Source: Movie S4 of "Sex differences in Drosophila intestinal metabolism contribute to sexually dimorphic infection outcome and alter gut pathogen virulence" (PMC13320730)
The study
The authors feed adult male and female Drosophila melanogaster the gut pathogen Pseudomonas entomophila mixed with sucrose, or sucrose alone as control, and compare the sexes in survival, bacterial load, defecation, gut movement, gut metabolism and the bacterium's own proteins.

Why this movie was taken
It belongs to an ex vivo assay in which contractions of dissected guts are counted. It is one of four matching movies (female or male, sucrose or P. entomophila). This one is a gut from a male of the w1118 iso lab strain, 1 h after exposure to P. entomophila, recorded in Schneider's medium. Single panel, greyscale, with no fluorescent marker described; the paper and labels do not name the individual gut regions in view. The movie covers 1 min of real time in 61 frames, about 1 s apart, played at 2 frames per second. The printed clock runs from 0 to 59.99 s. Scale bar 100 µm. The sex and treatment come from the caption and file number, not from labels in the frames.

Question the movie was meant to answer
Does the isolated gut contract during this minute, and if so where and how often?

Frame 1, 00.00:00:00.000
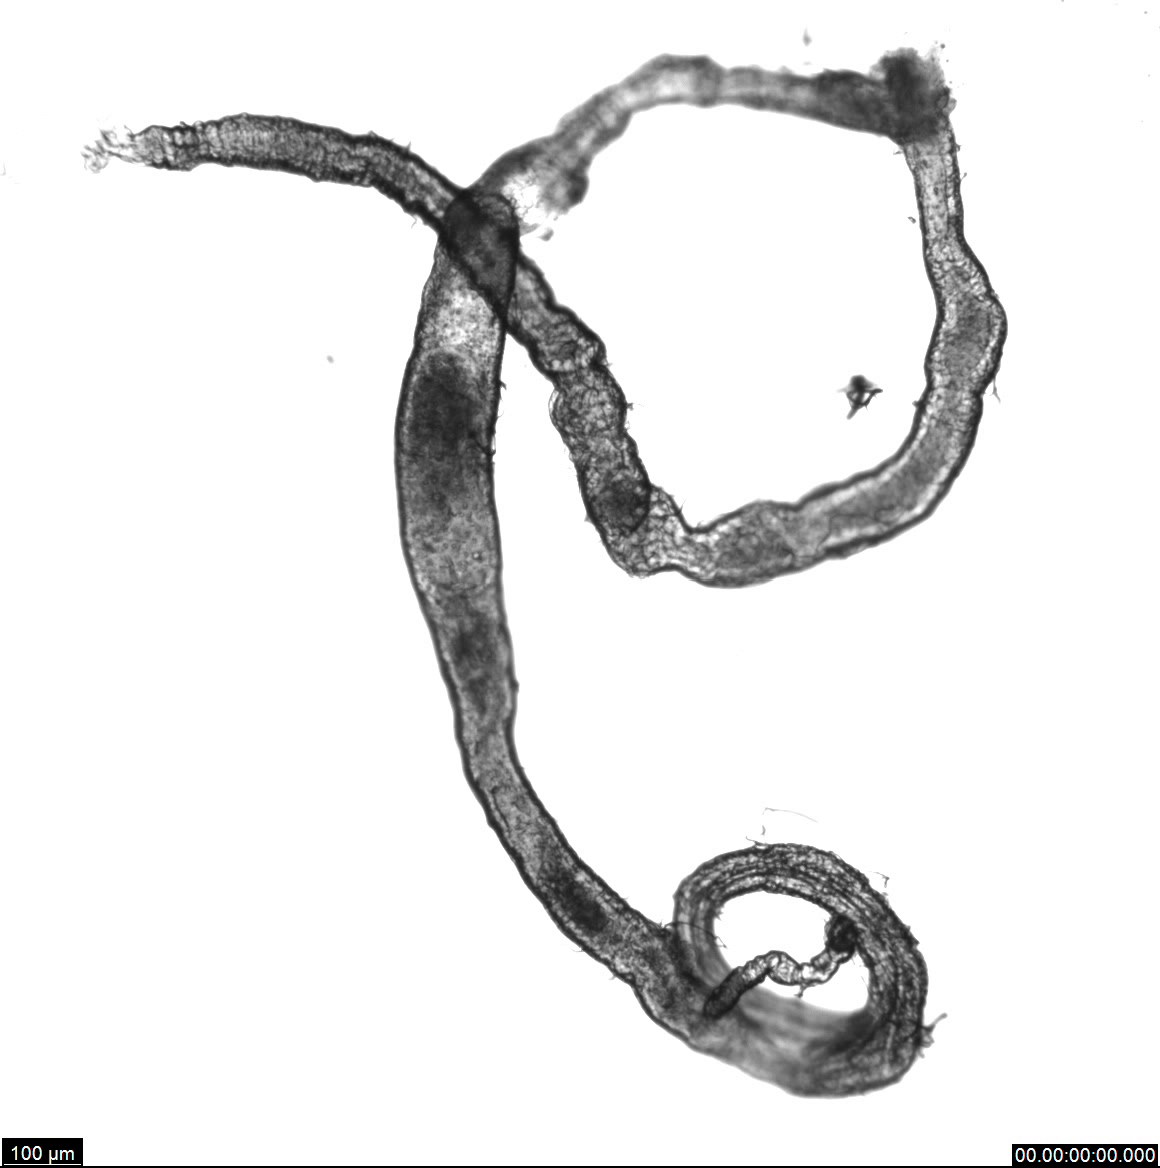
This is the dissected gut of an infected male fly: an epithelial tube of mainly absorptive enterocytes, with scattered hormone-secreting enteroendocrine cells, wrapped in circular and longitudinal visceral muscle. Circular fibres narrow the lumen and longitudinal fibres shorten the tube, so together they mix and move the contents. In other fly work, ingested opportunistic bacteria make enteroendocrine cells release DH31, which drives spasms of the longitudinal fibres that shorten the midgut and help expel the bacteria, while circular fibres were not seen to thicken (PMC6138423). With central input cut, this assay asks what muscle and local signals still do 1 h after *P. entomophila* exposure.

The tube still keeps its shape along most of its length, and a broad segment holds dense material, probably luminal contents, though thicker or overlapping wall would also darken it. The free, frayed end carries closely spaced cross-bands that look like circular muscle. It could be hindgut, but circular fibres also band the adult midgut (PMC10508689), so the region stays open. The beaded stretch further along is crumpled, and the smoother outer loop beyond it has one shallow waist below a rounded bulge. Any of these waists could be circular muscle held in contraction, or simply a resting fold. One frame cannot separate these: a contraction would show as a waist that tightens, relaxes or travels.

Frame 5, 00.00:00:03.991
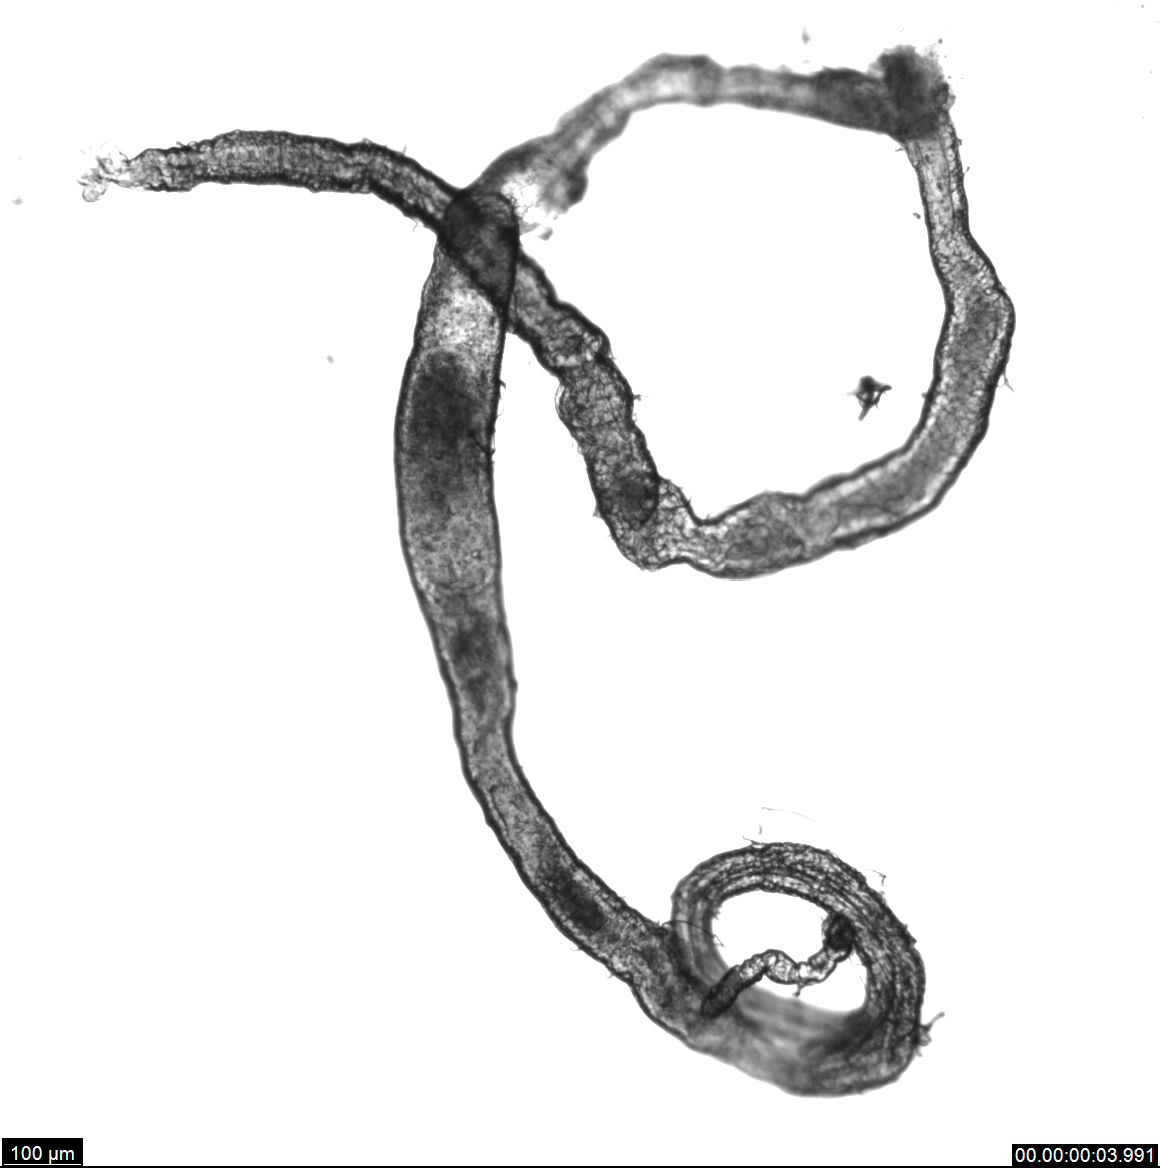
Circular muscle in the outer loop is letting go of a squeeze that began before the recording. The waist below the rounded bulge, still about 5% narrower than the resting tube at 1 s, opens by 4 s while the wall tissue stays in place. Relaxation of one ring explains this better than a fixed fold, which should not smooth out by itself.

The gut also bends. The cross-banded free arm swings toward the broad segment, its tip moving about 30 µm and fastest between about 1 and 2 s, and keeps nearly the same diameter. The beaded stretch and the outer loop shift outward together. Longitudinal fibres pulling harder on one side could bend the arm, but passive recoil or flow is also possible, since a loose particle inside the loop drifts the same way. The broad segment and the coil barely move, and the dense contents stay in place, so no transport is visible. The waists between the beads persist without travelling, which fits held tone or resting folds.

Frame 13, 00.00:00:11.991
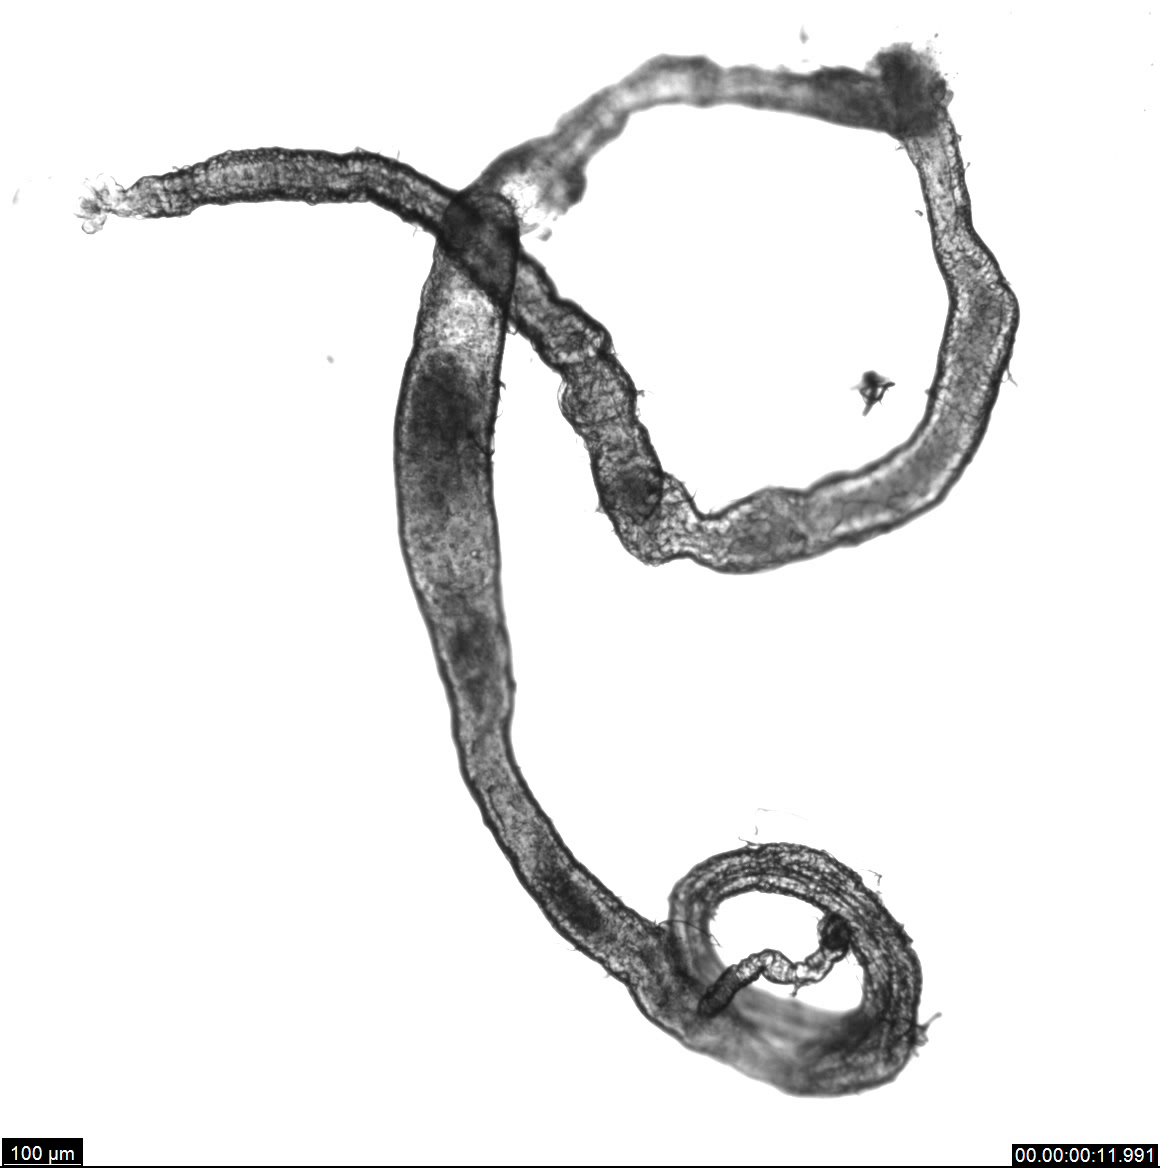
The outer loop fires a full contraction, so circular muscle in the isolated gut is active. Its walls start to draw in at about 5 s, and by 6 s the tube below the rounded bulge is about 11% narrower, with the lumen still open. The ring then loosens over the next 4 to 5 s. Tightening within about 2 s and relaxing more slowly is what a brief local muscle contraction should do, and it falls at the site of the earlier waist, so this patch can contract again within seconds. A slight one-sided indentation nearer the lower bend at 12 s is too faint to count.

The free arm keeps sweeping slowly toward the broad segment in small, same-direction steps, turning about the point where it crosses that segment. Its diameter and cross-bands barely change and it never swings back, so passive unbending after dissection explains it at least as well as longitudinal muscle. The waists between the beads stay in place, the broad segment holds its dense contents, and the coil remains almost still.

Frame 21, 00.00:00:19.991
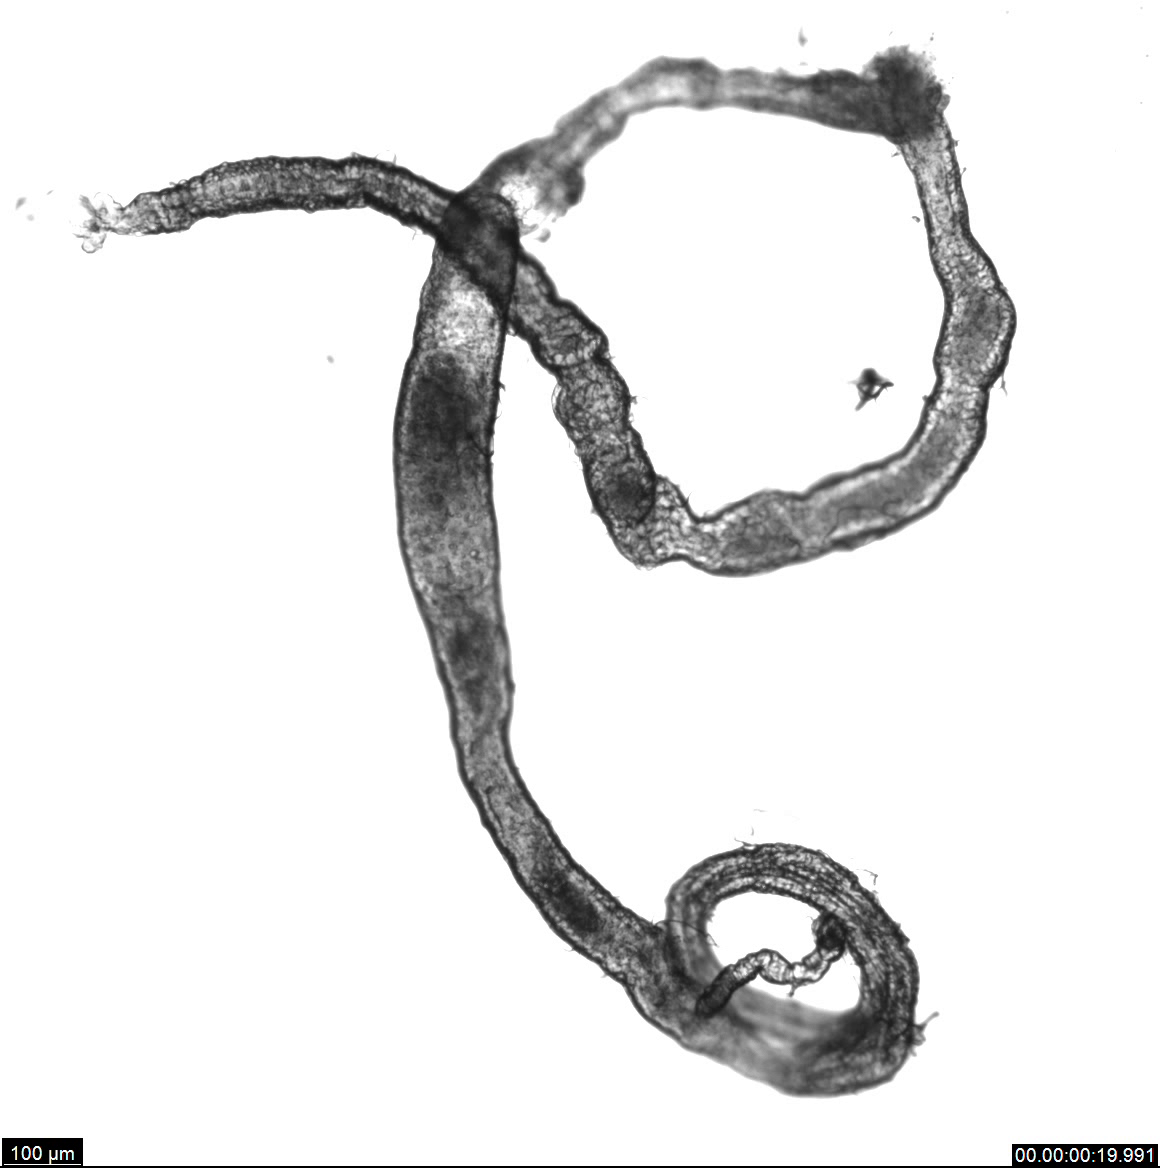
The outer loop contracts again after about 12 s of relative rest, by the same patch of circular muscle. The loop is smooth-walled until about 19 s. By 20 s both its walls pinch inward below the rounded bulge, narrowing the tube by about 11%, as deep as the squeeze at 6 s. An onset within about a second, at one ring of the tube, fits circular muscle firing locally much better than passive unbending or flow. The squeeze probably pushes some fluid into the bulge, though no contents can be followed across the waist.

The beaded stretch is drawn sideways in the same second, least at the beads furthest from the loop, so the loop is probably tugging it rather than the beads contracting themselves. The free arm continues its slow drift without a squeeze, while the broad segment keeps its shape and contents. The gap of about 14 s between the two onsets says the patch can rest for many seconds, but not yet whether it keeps a rhythm.

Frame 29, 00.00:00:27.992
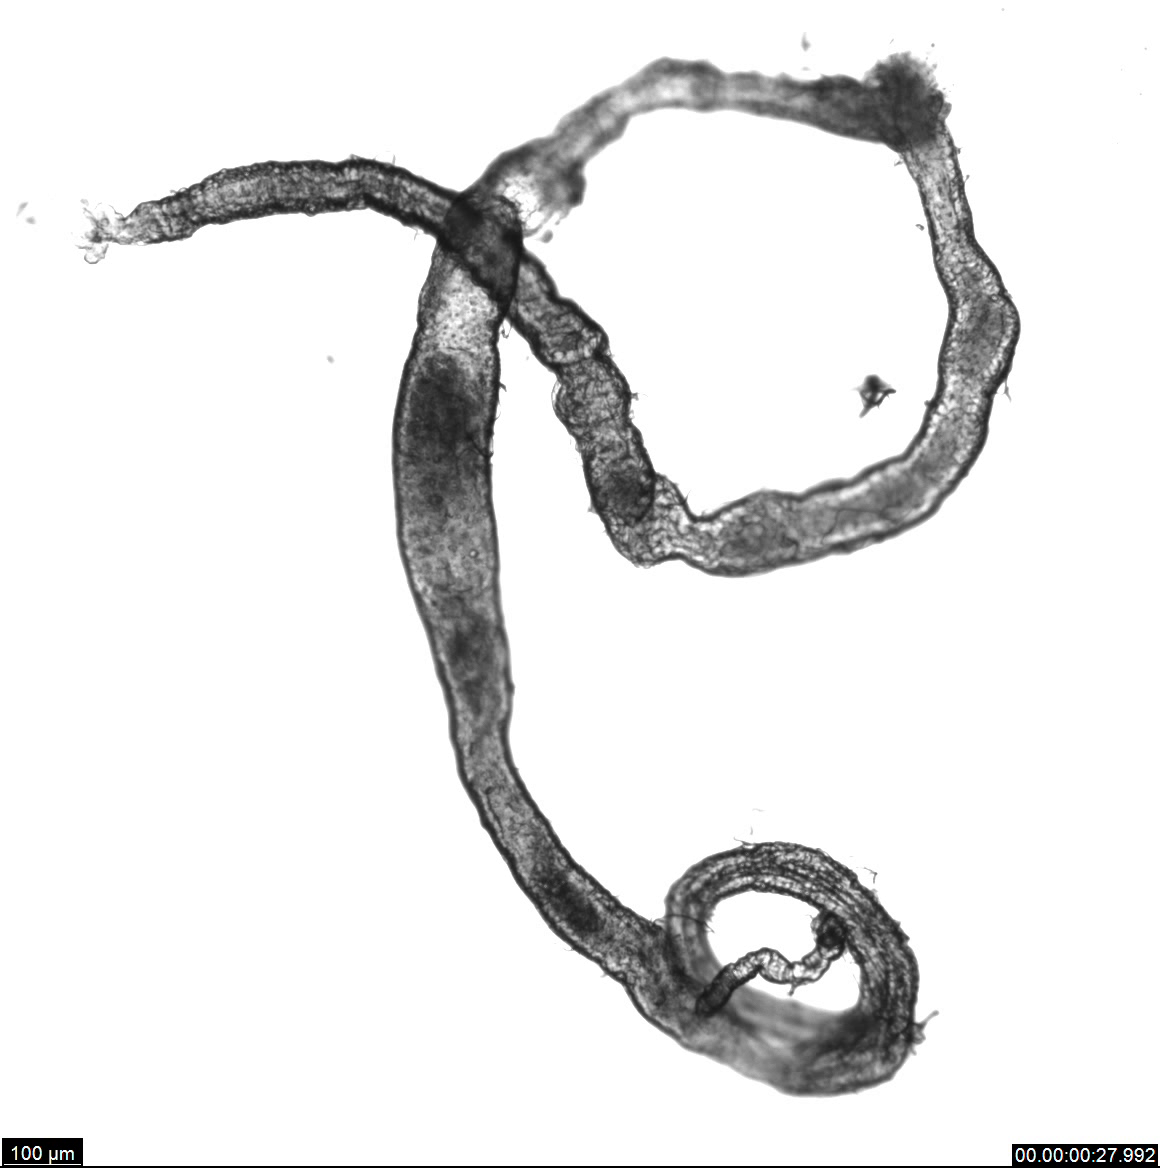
Two regions of circular muscle are now active in turn. The outer loop relaxes first: its waist is open by about 24 s. Then the broad, content-filled segment contracts at its upper end, between the crossing tube and the dense contents. One wall begins to indent at about 24 s, and by 25 s both walls are drawn in, narrowing the segment by at least 8% where both walls can be seen. Paired indentation within about a second points to a ring of circular muscle, and it loosens again over the next 3 s. The crossing tube hides part of the site, so whether this squeeze travels cannot be judged. The dense contents stay almost in place.

At 27 s the outer loop squeezes once more, by about 6%, near its usual site below the bulge, and is already easing at 28 s. The loop and the broad segment fire about 2 s apart but far from each other along the tube, so a shared trigger is only a guess. The beads hold their spacing, fitting held tone or fixed folds, and the free arm only creeps further. Contractility is therefore not confined to the loop, but no bulk transport is visible.

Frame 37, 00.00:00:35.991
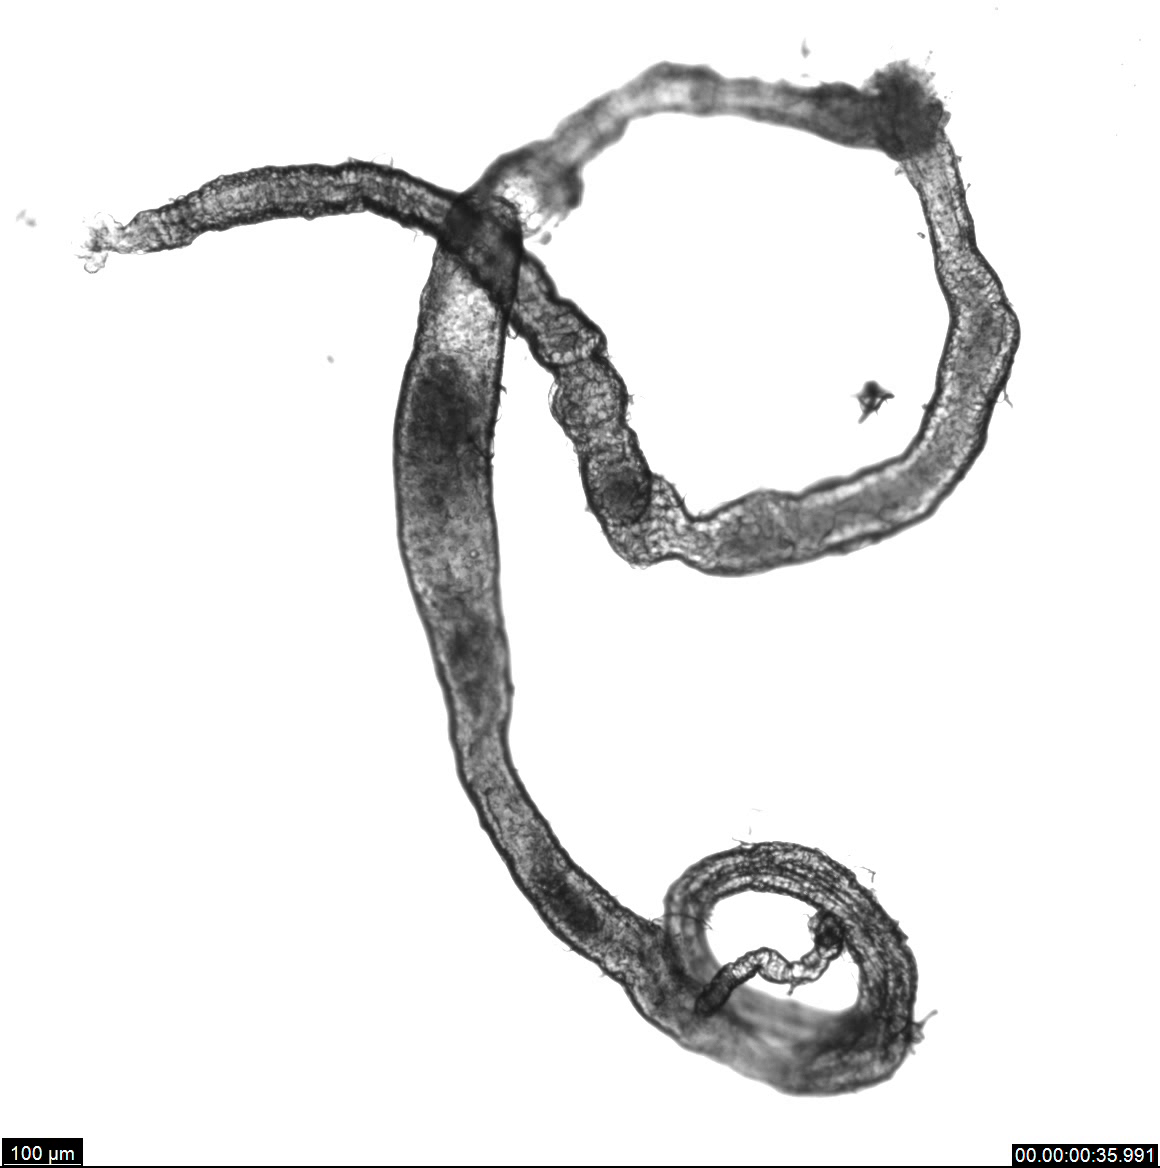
The outer loop's circular muscle contracts again, and this time the squeeze moves. The 27 s waist has opened by about 30 s. At 31 s a narrowing begins on the bulge side of the usual site, at 32 s it is a clear two-sided waist, and by 33 s the tightest part lies about 60 µm further toward the lower bend, with the tube up to 9% narrower. Tufts on the wall do not move that far relative to the tissue around them, so successive rings of fibres are being recruited, probably as excitation spreads between neighbouring muscle fibres or along local nerves. This resembles peristalsis over a short run; the wall has nearly reopened by 36 s, and no wave reaches the beaded stretch.

The broad segment's upper waist also finishes opening by about 31 s, so that contraction was brief too, and the dense contents remain where they were. The beads keep their spacing, and the free arm creeps on in the same direction without narrowing. The lower bend of the loop looks a little more angular, which passive settling could explain. Which end is anterior is uncertain, so the travelling squeeze cannot be called forward or backward.

